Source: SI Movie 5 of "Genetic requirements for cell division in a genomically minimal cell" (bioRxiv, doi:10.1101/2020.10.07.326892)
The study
The authors work with synthetic bacteria derived from Mycoplasma mycoides subspecies capri, which have no cell wall, and with strains whose genomes have been reduced. They film single cells growing and use added or deleted genes to study what affects cell shape and division.

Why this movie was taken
It follows one reduced strain, RGD6, which carries the minimized version of genome segment 6 in an otherwise near wild-type (JCVI-syn1.0) genome. Cells grow in SP4 medium at 37 °C in a chamber about 3 µm deep, fed by diffusion from a flow channel and sheltered from shear flow; they are free to move in it. Top panel: phase contrast, with the chamber walls visible. Bottom panel: the same field in fluorescence, showing constitutively expressed mCherry (shown in grey), a marker for cytoplasmic protein. 31 frames, clock printed in hours from 0.0 to 7.5 h, so about 15 min apart. Scale bar 5 µm.

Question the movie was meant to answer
How do the shape, size and arrangement of RGD6 cells change, if at all, over hours without shear flow, and where is cytoplasmic protein found?

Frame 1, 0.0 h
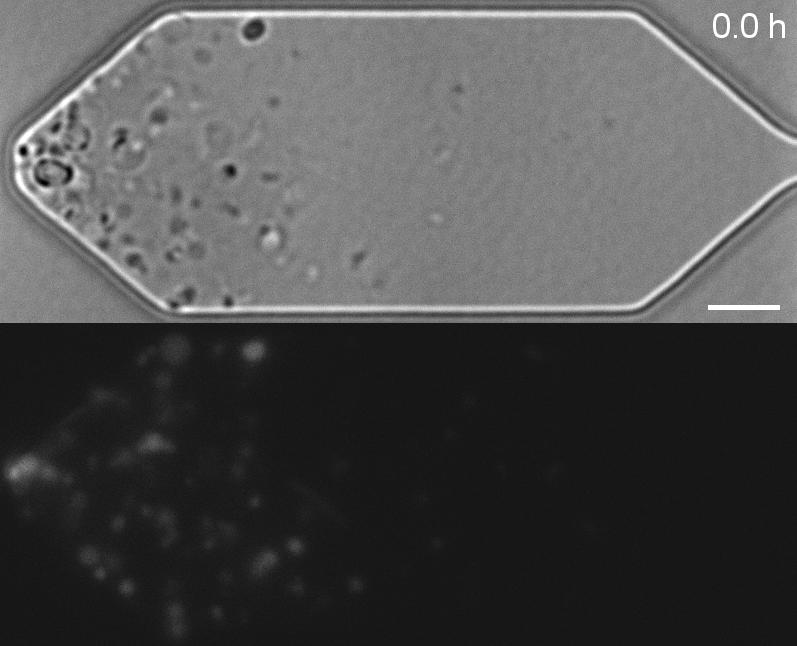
The system is a population of wall-less bacteria, each enclosed only by a flexible membrane, so cell shape depends on the balance between membrane area and cytoplasmic volume and on whatever proteins bend or constrict that membrane. A growing cell has to add both lipid and cytoplasm, then pinch into daughters without a wall to guide it. In related work, the minimized segment 6 lacks 19 genes that were later restored, including *ftsZ*, *sepF* and others of unknown function, and near wild-type JCVI-syn1.0 cells are spheroidal and double in about 1 h [PMC6609329]. The experiment asks whether RGD6 cells still partition growth into small cells when no shear can help pull them apart.

At the start the population is sparse and already uneven, gathered toward the closed end of the chamber, with the rest nearly empty. Most bodies are submicron to about 1 µm. The strongest mCherry comes from dense bodies wedged at the closed tip, followed by a dense round cell of about 1.6 µm by the side wall, so these hold cytoplasm. A ring-like body about 2.5 µm long near the tip has no clearly matching signal, and a few fainter rings of about 2 µm lie farther out; they may be cytoplasm-poor vesicles, though drift between the two exposures could also separate them. The weaker, blurred mCherry elsewhere probably reflects small volumes and cells floating out of focus. Growth and division cannot be judged yet.

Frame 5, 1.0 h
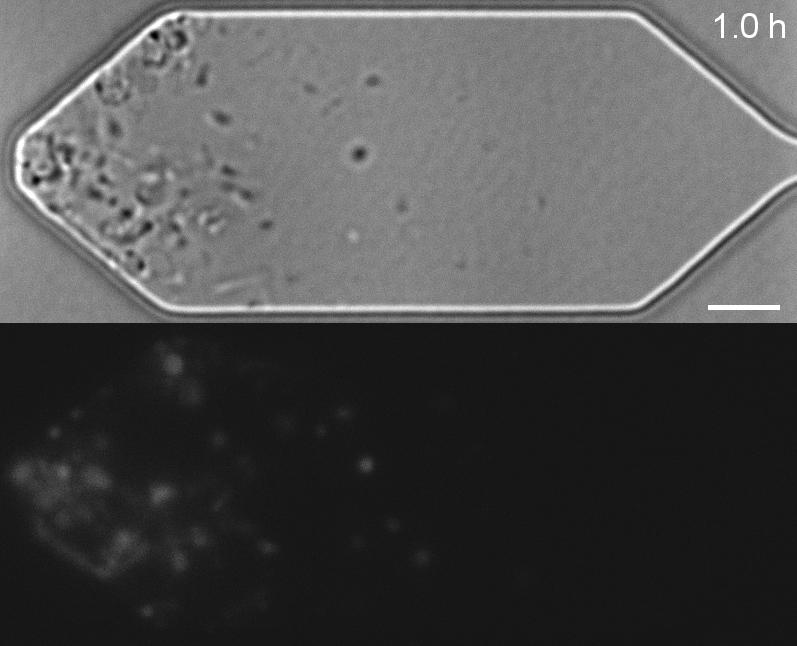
RGD6 cells gather toward the closed end during this hour rather than adding much cytoplasm. mCherry summed over the chamber stays nearly level, while the share at the closed end rises by about a quarter and the rest loses a similar amount. Nothing shows clear enlargement or a completed division. The cells remain separate and change places between successive images, so individuals cannot be followed; Brownian motion and weak residual flow probably do the mixing.

The shape range is wide. Submicron cells lie beside ring-like bodies of about 1.5–2 µm near the sloping walls, while the large ring at the tip can no longer be identified. These rings still lack a convincing matching mCherry signal, so cytoplasm-poor vesicles remain plausible but unproven. At 0.5 h a straight thread about 5 µm long, too faint in mCherry to match, lies free of the walls, so elongated bodies are present early. By 1.0 h, a thin mCherry line about 6 µm long follows the lower sloping wall. It may be a filamentous cell, whose cytoplasm extends without being partitioned, but a chain of cells or one moving during the exposure would look similar.

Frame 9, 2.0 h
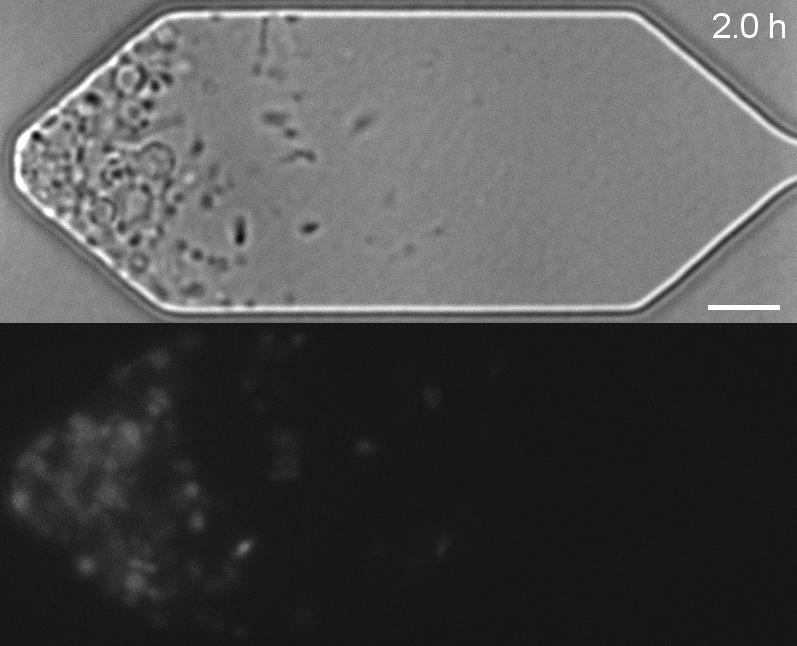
The RGD6 population is adding biomass now. The closed end fills steadily over the hour until cells pack against both sloping walls, and mCherry summed over the whole chamber rises by about half, without a loss elsewhere that gathering would require. No division can be followed.

Growth is being packaged unevenly. Beside submicron cells, pale thin-rimmed vesicles about 2.5 µm across now sit at the inner edge of the crowd. mCherry is weak around them, which supports cytoplasm-poor interiors, although movement between exposures still prevents a firm match. Their membrane area has probably outrun cytoplasmic synthesis, or they have taken up water or fused.

Other cells elongate: a rod about 2 µm long at the crowd's lower edge is rich in mCherry, and thin threads of several microns appear in phase contrast, strengthening the filament reading of the earlier line. Missing *ftsZ*, *sepF* or other segment 6 genes could explain this failure to partition, but the movie alone cannot assign the cause.

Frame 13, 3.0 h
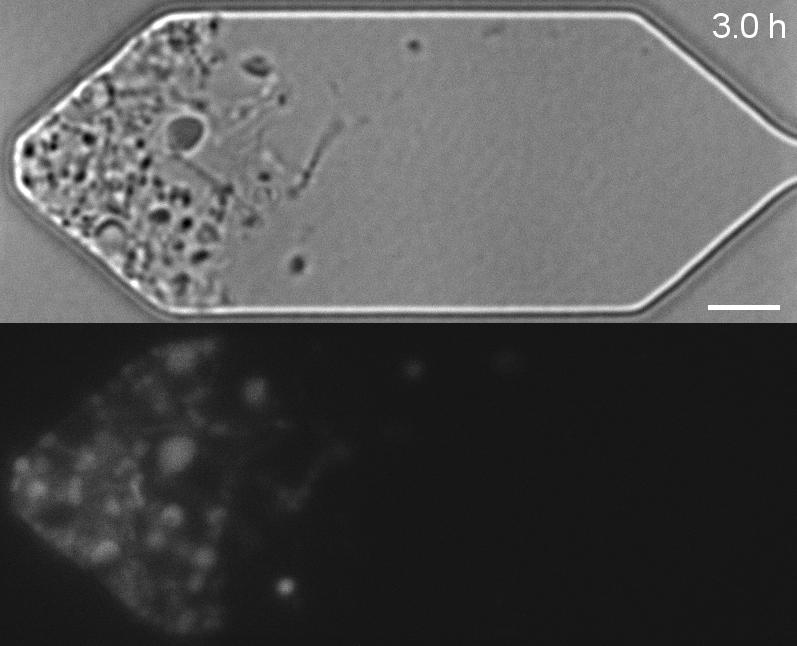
RGD6 cells keep adding cytoplasm without dividing it evenly into small cells. mCherry in the chamber rises by about 75% in this hour, a doubling in roughly 75 min, and the crowd's inner edge advances by roughly 3 µm, while the open half stays nearly empty.

The clearest new form is a dense round cell about 2.7 µm across at that edge, whose mCherry fills its outline. Such a cell has kept cytoplasmic synthesis going while failing to partition it, and is now nearly as wide as the chamber is deep. Similar but smaller mCherry-rich bodies appeared from 2.5 h. If they are the same cell, its projected area grows by about two thirds in half an hour while its mCherry rises by only about a quarter, which fits swelling or flattening better than fusion with another full cell. Pale vesicles persist near the sloping walls, so large RGD6 bodies seem to be of at least two kinds.

Threads just beyond the crowd differ in form. At 2.8 h one resembles a straight row of tiny beads, as in a chain or pearled tube, while at 3.0 h a smoother thread of about 5 µm has a faint matching mCherry line, so cytoplasm runs along it. Thinner threads nearby lack clear signal, perhaps because their volume is tiny.

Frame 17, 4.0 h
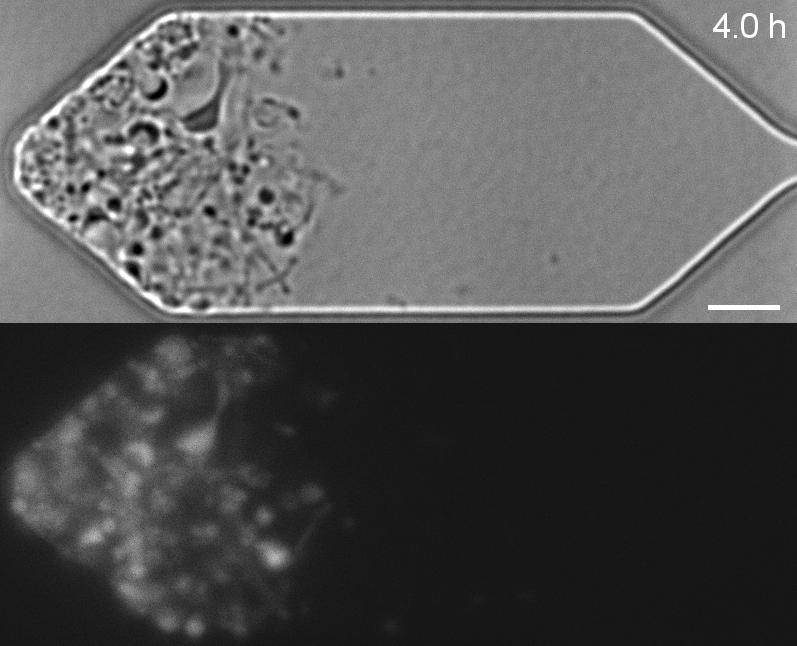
RGD6's largest cell now has its cytoplasm pushed to one side by a pale compartment. The likely same body, round at 3.0 h, becomes oval, then tapers to a lens with a pale region beside it by 3.8 h. By 4.0 h a dense wedge with a thin tail, together about 5 µm long, curves around a vesicle about 3.5 µm wide. mCherry fills wedge and tail but is weak in the vesicle, so this match is much firmer than earlier ones. A smaller mCherry crescent nearby also caps a pale interior.

The vesicle may be an internal vacuole: in *Listeria* L-forms, excess membrane invaginates to form internal vesicles filled with outside fluid [PMC5123018]. It may instead be a vesicle outside the cytoplasm but joined to the cell; in another RGD6 recording of this study, vesicles without mCherry grow from filament ends. A separate vesicle pressing on the soft cell is also possible. My earlier split into two kinds of large body may therefore be too sharp.

The crowd spreads about 4–5 µm further and its mCherry brightens, consistent with continuing growth. At 3.2 h threads up to about 8 µm long cross beyond its edge, some faintly filled with mCherry, and a shorter one still carries signal at 4.0 h. No division can be followed.

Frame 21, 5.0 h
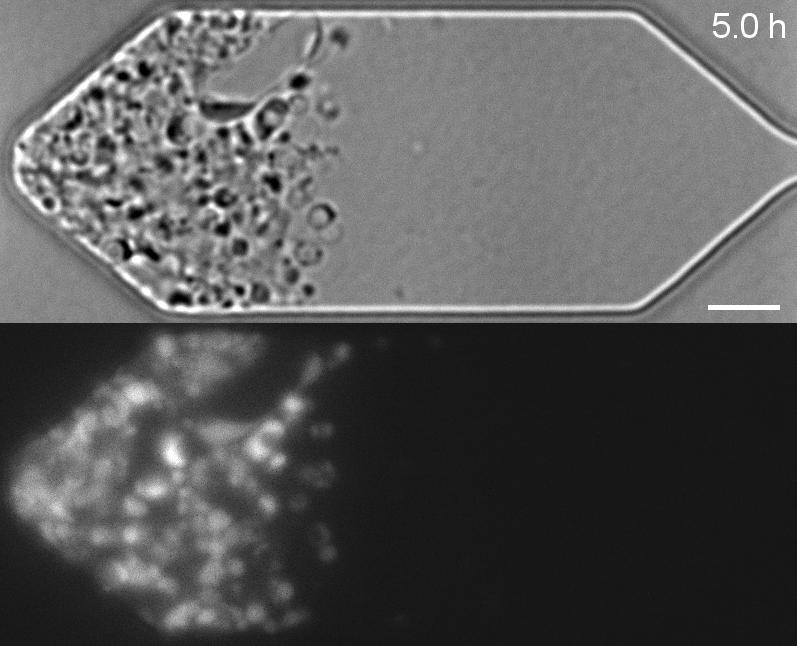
One RGD6 body keeps gaining enclosed area faster than cytoplasm. The pale compartment beside its wedge grows from about 3.5 µm to about 8–10 µm long, roughly doubling in projected area, and reaches the side wall with almost no mCherry inside. The wedge's tail first swells into a second lobe joined by a narrow neck; by 5.0 h a lens about 4 µm long and a separate-looking sliver line the compartment's rim. This persistent association argues against a chance neighbour pressing in. It fits an internal vacuole or a vesicle joined to the cell, and does not choose between them. The neck may have thinned or broken, but bright cells obscure it, so this is not a demonstrated division.

At 4.5 h, an arc more than 10 µm long, faintly marked by mCherry, bounds part of the crowd, then disappears. It was probably a very thin cell or giant vesicle that collapsed or moved.

The crowd's edge advances only about 1–2 µm, yet its mCherry brightens and bodies pack more densely, suggesting continued growth. Smaller cells also show cytoplasmic crescents around pale interiors, so this imbalance is not confined to one cell.

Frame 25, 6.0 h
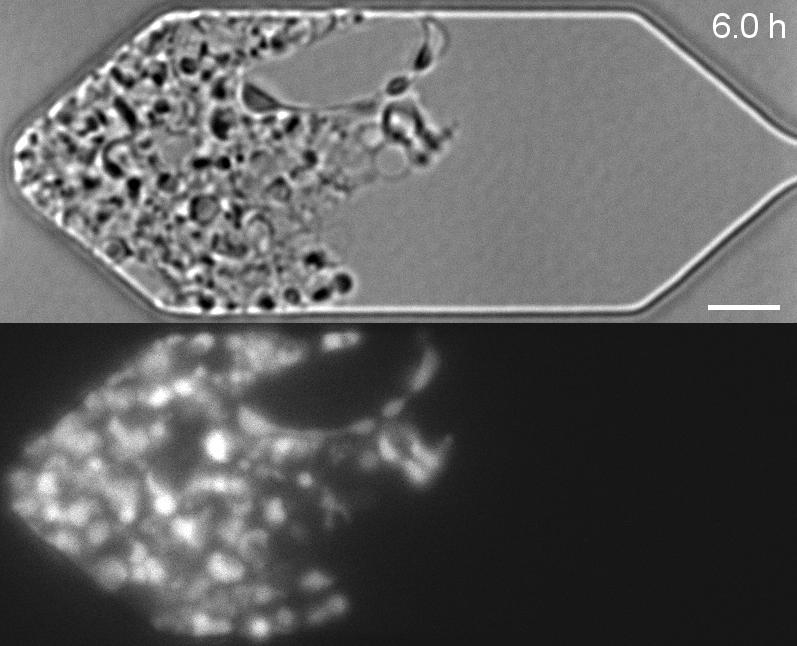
RGD6's giant body keeps enclosing volume without a matching gain in cytoplasm, and its cytoplasm is now drawn out along the rim. The pale compartment lengthens from about 8 µm to about 13 µm and more than doubles in projected area, while mCherry across the chamber rises by about 55%. Its interior stays nearly free of mCherry. At 5.2 h a faint membrane is already visible on its far side near the wall, so the compartment is closed by its own boundary.

A wedge, a thin strand and a row of lens-shaped beads line the other side. The strand carries mCherry from the wedge toward the beads from 5.2 h onward, so the pieces are not all separate, although the gap before the end lens is almost as dim as the interior and its connection is uncertain. The beads resemble membrane pearling, in which tension gathers contents into swellings; in *Listeria* L-forms such swellings stay linked by thin strands [PMC5123018]. No bead is seen to separate as a daughter.

A neighbouring cell appears to hollow out: nearly filled by mCherry at 5.2 h, it becomes a ring by 5.5 h, enlarges by 5.8 h, then is replaced by an irregular, looped body at 6.0 h. This fits an internal vacuole, although a cell wrapped around a vesicle could look alike.

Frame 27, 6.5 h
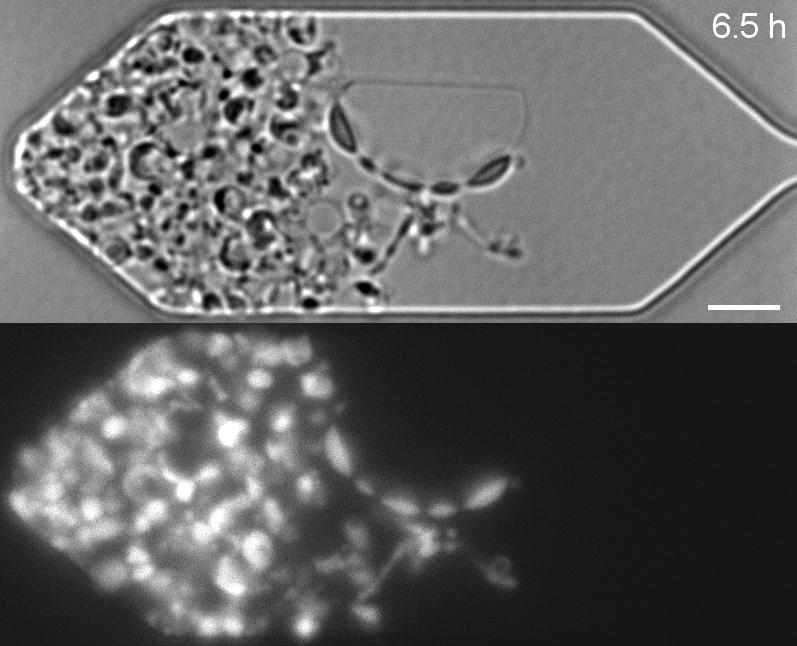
RGD6's giant body is now gathering its cytoplasm into separate pockets along one side of a closed membrane sac. As it moves off the side wall by 6.2 h, its faint far-side membrane is exposed almost along its whole length, with almost no mCherry. The body, about 13–14 µm long, travels as a unit with its pockets attached. That shows firm attachment, but a vesicle with cells joined to its surface would travel the same way as a cell containing a vacuole.

The mCherry strand shortens into a central segment by 6.2 h, and five unequal pieces already line the rim; by 6.5 h they are more clearly separated lenses. If the sac is a vacuole, cytoplasm probably collects where outer and vacuolar membranes part, and is squeezed out where they lie close. Signal between lenses is weak, so continuity is uncertain; attached daughters remain possible, but none detaches.

Beside it, the looped body probably collapses into a branched chain of small beads, then a branched cluster with mCherry-bearing arms of about 4–6 µm, suggesting surplus membrane folded into tubes. More crescents around pale interiors appear in the crowd, while its overall extent changes little.

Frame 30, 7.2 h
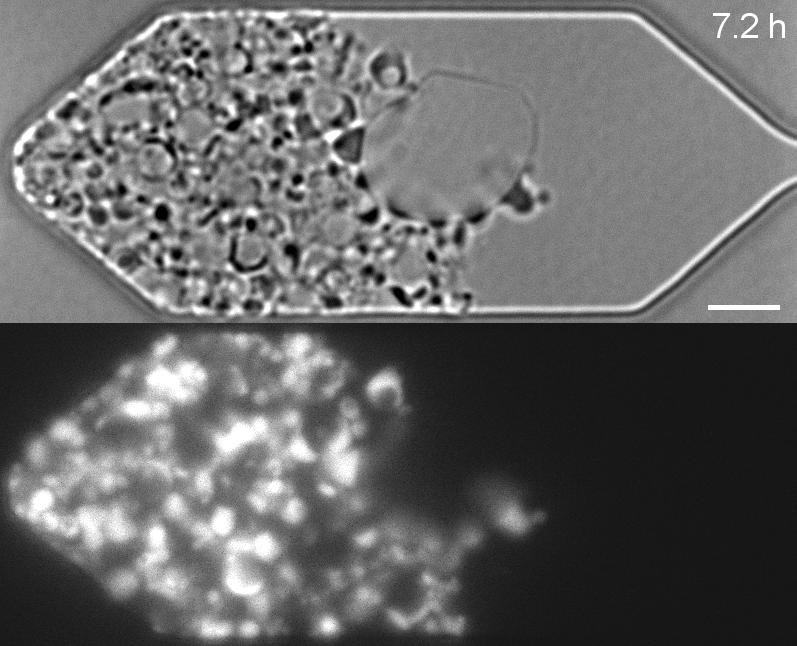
RGD6's giant body is rounding up while its cytoplasm stays in discrete pockets on the rim. The sac deepens steadily from about 7–8 µm to 10–11 µm and shortens slightly to about 12 µm; its projected area rises by about a quarter, so it still gains enclosed volume, probably by taking up fluid, while its interior remains almost free of mCherry. By 6.8 h the two end lenses become outward-pointing triangles, and the middle ones later shrink to small caps. Tethers or adhering neighbours may pull the pockets outward: at 6.8 h a thin thread about 5 µm long runs from the tip of the free-end triangle into the clump below, and by 7.0 h only a short stub remains. No pocket is seen to detach as a daughter.

The branched cluster beside the sac retracts by 6.8 h into a clump of beads and pale vesicles, so its arms were temporary. Meanwhile the crowd spreads about 6 µm along the side wall beneath the sac by 7.0 h, by growth, movement or both, and then holds there. A cell about 2.5 µm wide near the sac has a clear mCherry crescent around a pale interior, so this imbalance recurs in smaller cells.

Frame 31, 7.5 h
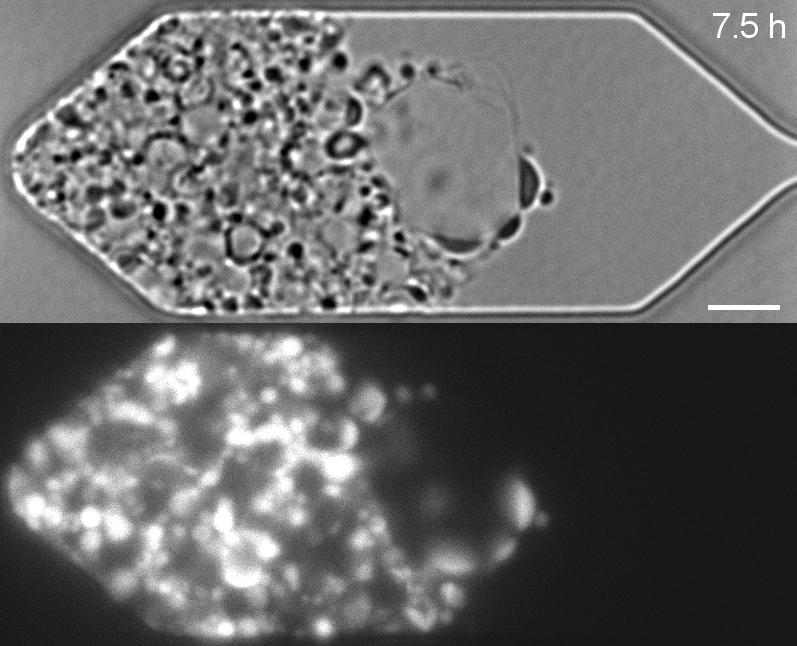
RGD6's giant body stops expanding noticeably and its cytoplasm settles into fewer, smoother pockets. The sac changes from about 12 × 10.5 µm to roughly 10 × 12.5 µm, so its projected area is nearly unchanged. The wedge at its free end becomes a rounded, mCherry-rich lens about 4 µm long, suggesting that local pulling has relaxed and surface tension now shapes it. Two other lenses replace several small caps along the rim, probably through coalescence or shape change.

On the crowd side, the triangular pocket is gone, and a hollow-looking, mCherry-rich oval about 3 µm long occupies its place. The pocket may have rounded off the sac, which would be the nearest thing here to a daughter separating, or another cell may have moved in; one interval cannot tell. Two faint membrane lines separate along the upper edge, which could be an outer and a vacuolar membrane, or a fold. Blurred mCherry patches within the outline are probably pockets above or below focus. The small bead beside the lens persists but does not detach.

In the crowd, a cell about 3 µm wide changes from an open crescent to a nearly closed ring. By the end, mCherry in the chamber has risen about 20-fold since the start, with growth of the signal slowing late. RGD6 has packaged this biomass in very unequal, often hollow bodies, with no traceable division into uniform small cells.

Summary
RGD6 cells have no wall, so their shape follows the balance between membrane area, enclosed volume and any proteins that constrict the membrane. Cytoplasm increases steadily here, but it is not packaged evenly. At 0.0 h the population is sparse and mostly submicron to 1 µm, and during the first hour it mainly gathers. From 1 to 5 h mCherry in the chamber doubles about every 75 min, and by 2.0 h the closed end holds rods, threads and pale vesicles among small cells. A round, mCherry-filled cell about 2.7 µm wide appears at 3.0 h. What is probably the same cell has a pale compartment beside its cytoplasm by 4.0 h. That compartment reaches 8–10 µm by 5.0 h and about 13 µm by 6.0 h. From 6.2 h five mCherry-rich pieces line one side of its closed sac, which then rounds up and by 7.5 h has nearly stopped expanding. From 4 to 6 h the compartment doubles in area about every 50 min, faster than the population's mCherry. The crowd meanwhile spreads and brightens, and many smaller cells become crescents or rings. Membrane and fluid volume probably outrun cytoplasm, while reliable partitioning is lacking.

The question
The movie answers this partly. Without shear, the population shifts from sparse, mostly small bodies (0.0 h) to a dense mixture of submicron cells, threads, hollow bodies and one giant sac (2.0, 5.0, 6.5 and 7.5 h). That range is clear. JCVI-syn1.0 in the same kind of chamber (SI Movie 1) fills it with small, fairly uniform cells and no such sacs. mCherry lies in small cells, in some threads, and in crescents, rings or lenses beside pale interiors; the giant's interior is nearly free of it. The 6.5 and 7.5 h frames show this best. The movie cannot establish lineages or division rates, because cells mix and 15 min intervals miss events. It also cannot show whether a pale compartment is a vacuole inside a cell or a vesicle with cells joined to its surface, or say which missing gene causes the phenotype.

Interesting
1. The giant's lumen grows about five-fold in projected area in two hours (4.0–6.0 h) while excluding mCherry. It could be a vacuole taking up fluid, possibly of medium origin, a vesicle growing from the cell's surface, as at RGD6 filament ends in SI Movie 4, or the product of vesicle fusion. Expansion is certain; its topology and source are unknown. Membrane dye plus a fluorescent dextran, added before or after the lumen forms, and osmotic shifts would separate these.

2. Cytoplasm on the rim changes from wedge and strand (5.2–6.0 h) to five pieces (6.2–6.5 h) to fewer, smoother pockets (7.5 h), and one crowd-side pocket may have rounded off. Membrane tension and adhesion may set this pattern, perhaps without division proteins; *Listeria* L-forms form pearled, strand-linked vesicles independently of FtsZ [PMC5123018]. I am confident in the redistribution, less in the cause. Photobleaching one lens would test whether pockets connect; changing osmolarity would test tension.

3. A hollow neighbour probably becomes a looped body (6.0 h), then a branched cluster (6.2–6.5 h) that retracts by 6.8 h. Collapse of its compartment could leave surplus membrane as tubes. Its identity across frames is uncertain. Imaging every few seconds with a membrane dye, and puncturing compartments by laser, would test this.

